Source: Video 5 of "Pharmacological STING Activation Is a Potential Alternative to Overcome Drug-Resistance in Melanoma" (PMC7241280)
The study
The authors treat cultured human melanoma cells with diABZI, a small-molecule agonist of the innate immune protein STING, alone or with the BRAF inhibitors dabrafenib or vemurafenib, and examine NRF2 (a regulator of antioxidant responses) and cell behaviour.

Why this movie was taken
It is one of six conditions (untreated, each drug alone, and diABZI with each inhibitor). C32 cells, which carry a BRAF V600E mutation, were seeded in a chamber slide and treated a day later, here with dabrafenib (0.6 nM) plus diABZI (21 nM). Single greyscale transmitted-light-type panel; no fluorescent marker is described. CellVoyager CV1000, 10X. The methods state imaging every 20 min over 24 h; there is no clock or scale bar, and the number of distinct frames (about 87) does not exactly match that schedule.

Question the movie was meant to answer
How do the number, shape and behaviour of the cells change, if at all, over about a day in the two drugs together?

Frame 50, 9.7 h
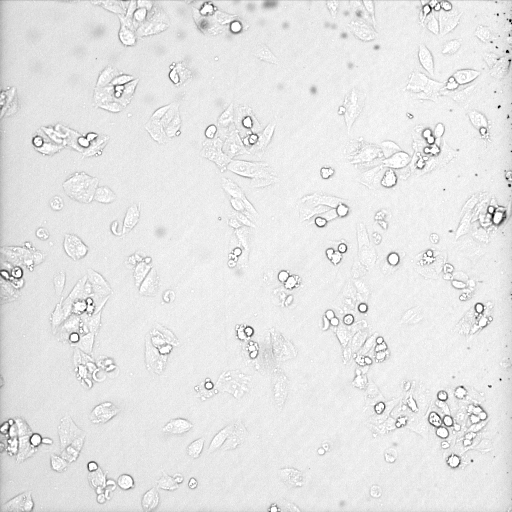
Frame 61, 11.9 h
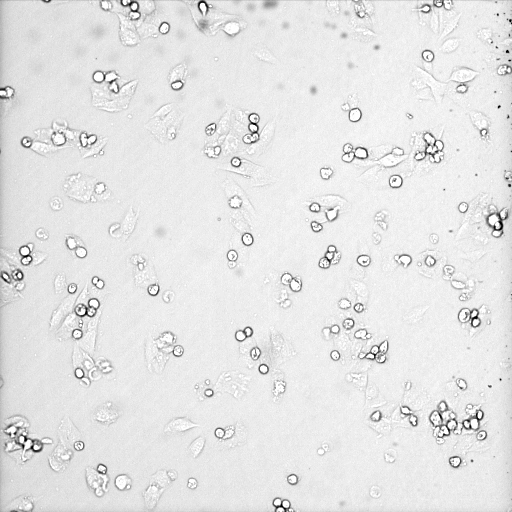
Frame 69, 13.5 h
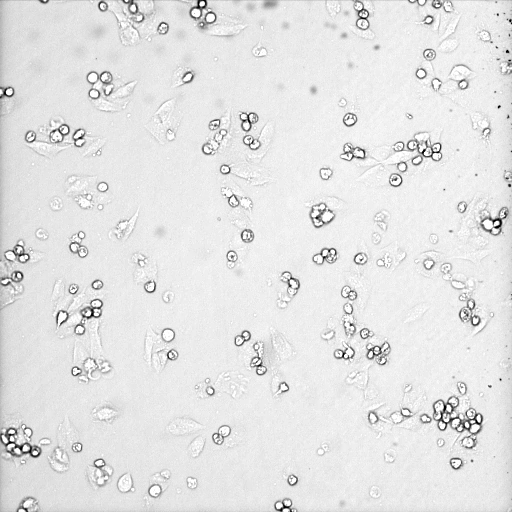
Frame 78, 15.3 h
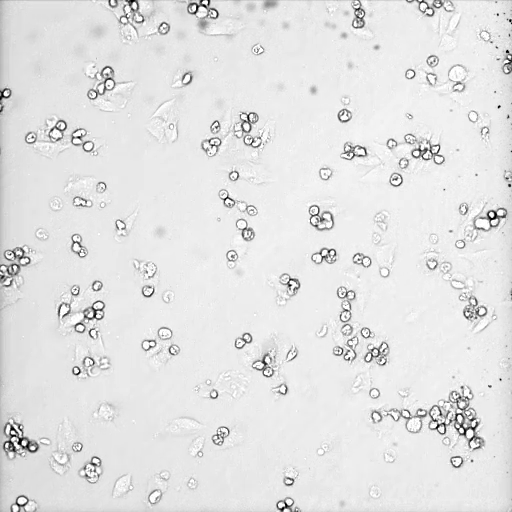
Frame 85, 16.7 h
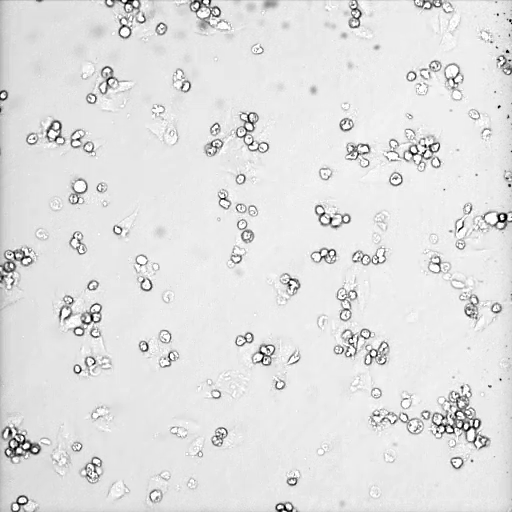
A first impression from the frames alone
Cells that collapsed early persist as refractile bodies for about 12 h, and one cluster then seems to bleb a second time. Seen: flat cells here bleb at about 8.7-9.7 h, are smooth dark-edged spheres by about 11 h and sit as a compact trefoil for hours; the group loosens by about 22.6 h and is ragged and lobed at 24.0 h. Established: cultured apoptotic cells usually progress to secondary necrosis and lose refractility, and blebbing needs ATP and actomyosin. Inference: some 'dead' spheres may still be alive, held in a detached or sublethal state and able to contract again. The alternative is a hidden thin cell collapsing beneath the cluster.

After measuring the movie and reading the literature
Dying melanoma cells rest, then change shape again
Some melanoma cells that had shrunk into still, dark-edged balls stayed that way for about 7 to 11 hours and then turned lumpy, in some cases swelling and fading, which looks more like delayed bursting of dead cells than revival, though no test of life or death was made.

What cannot be shown comes first: these are greyscale movies with no dye, so whether a sphere is alive, and how it dies, is untested. What is seen is a second shape change in seven of nine collapsed bodies that I followed in this movie, mostly chosen because they changed, so this is not a rate.

The first reader's observation holds. Cells in the cluster right of centre bleb and shrink one after another between about 8.5 and 12 h, then sit as smooth, dark-edged balls until about 20 h. The file holds 73 distinct images, exactly 24 h at 20 min, so timing can be trusted. The late change is staggered: the middle body deforms at f103 and is a pale ghost from f110; the right and left turn lobed at f117-119. The outline grows from about 370 to 518 px.

An unseen cell is not needed. One did collapse into the cluster earlier, at f58-60, but the late change also appears in balls with open ground around them. S4 holds 122-133 px for 6.5 h, swells to 171 px at f114, and one frame later is 101 px with its rim reduced from about -77 to -47. S2 grows from about 100 to 182 px as its rim fades from -125 to -71. Swelling and fading without re-spreading fit secondary necrosis, the known end of uncleared apoptotic cells.

Several results pull the other way. S1 shrank without swelling; S3 became spiky yet stayed dark. The cluster's dark-pixel count barely fell, one cluster track showed no area rise, and four of seven bodies had not become ghosts when filming ended. S3 in particular could be active blebbing. The paper's MTS of about 74% (by eye) also leaves room for live spheres. I therefore put delayed lysis at about 70%.

In Video 3 (vemurafenib alone), of four followed bodies one clearly repeats the sequence, one probably, one slightly and one not, so it is not peculiar to the drug pair. One sphere in Video 6 and two in Video 4 do not show it; none was followed in Videos 1 and 2.

The paper counts cells and mentions dying cells; Fig. 4, Fig. S3a and the passages read do not describe these phases. Beyond PMC5216131 only the cell line, drugs and the long interval are new. An impermeant dye with a caspase reporter would decide.

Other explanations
1. Spheres still alive that contract again (first reader), about 18%. For: S3 turns spiky while still dark; bodies stay optically intact for hours; the paper's MTS for this pair is about 74% of control (read by eye), though on another plate and density. Against: S4 and S2 enlarge and fade, the middle body, S1 and S4 end pale, none re-spread. No dye test exists to exclude it.
2. Hidden thin cell collapsing under the cluster, about 5%. For: another cell does collapse into this cluster at f58-60. Against: the late change is within already visible bodies and also occurs in isolated S1, S2 and S4.
3. Fragmentation into apoptotic bodies, about 5%. For: lobes, and S1 loses area. Against: the others mostly stay together.
4. Focus, compression or repeated frames, about 2%. Repeats are explained, drift is small, and neighbours in the same frames stay sharp.

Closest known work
Nearest paper opened: PMC5216131 (passages). Caspase-3 cleavage of DFNA5/GSDME carries apoptotic cells from blebbing to swelling and ballooning (secondary necrosis), with time-lapse. Same: early blebs, then a swelling end. Differs: macrophages and 293T cells, hours-long imaging with lysis assays. Left as new here: only the cell line and drugs, and a smooth interval of about 7-11 h in a few followed bodies.
PMC11799124 (passages): non-adherent melanoma cells with apoptotic features studied for recovery (anastasis); keeps rival 1 open, no recovery seen here.
PMC9047449 (passages): phase imaging of apoptosis and necrosis over 2-4 h; too short for this interval.
Abstract openings only: PMC10657445 and PMC6288192 (NINJ1 and GSDME in secondary necrosis), PMC4111512 (late blebbing after a bacterial toxin).

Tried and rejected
Automatic smooth-to-ragged screen in all six movies: hits were mainly cell contacts and it missed S2 and S3, so its counts, and any negative from it, are dropped. First body-following runs failed for several bodies and were redone; S3 area and late S1 area remain poor. Motion in the cluster box: background box contained cells. Video 3 V3d: no second phase. V3b lobes from about f109 but touches a neighbour. Video 4 body (116,169): a rounded cell that seems to divide, not a quiet sphere. Strip positions in Video 1 and two in Video 6 held no usable sphere.

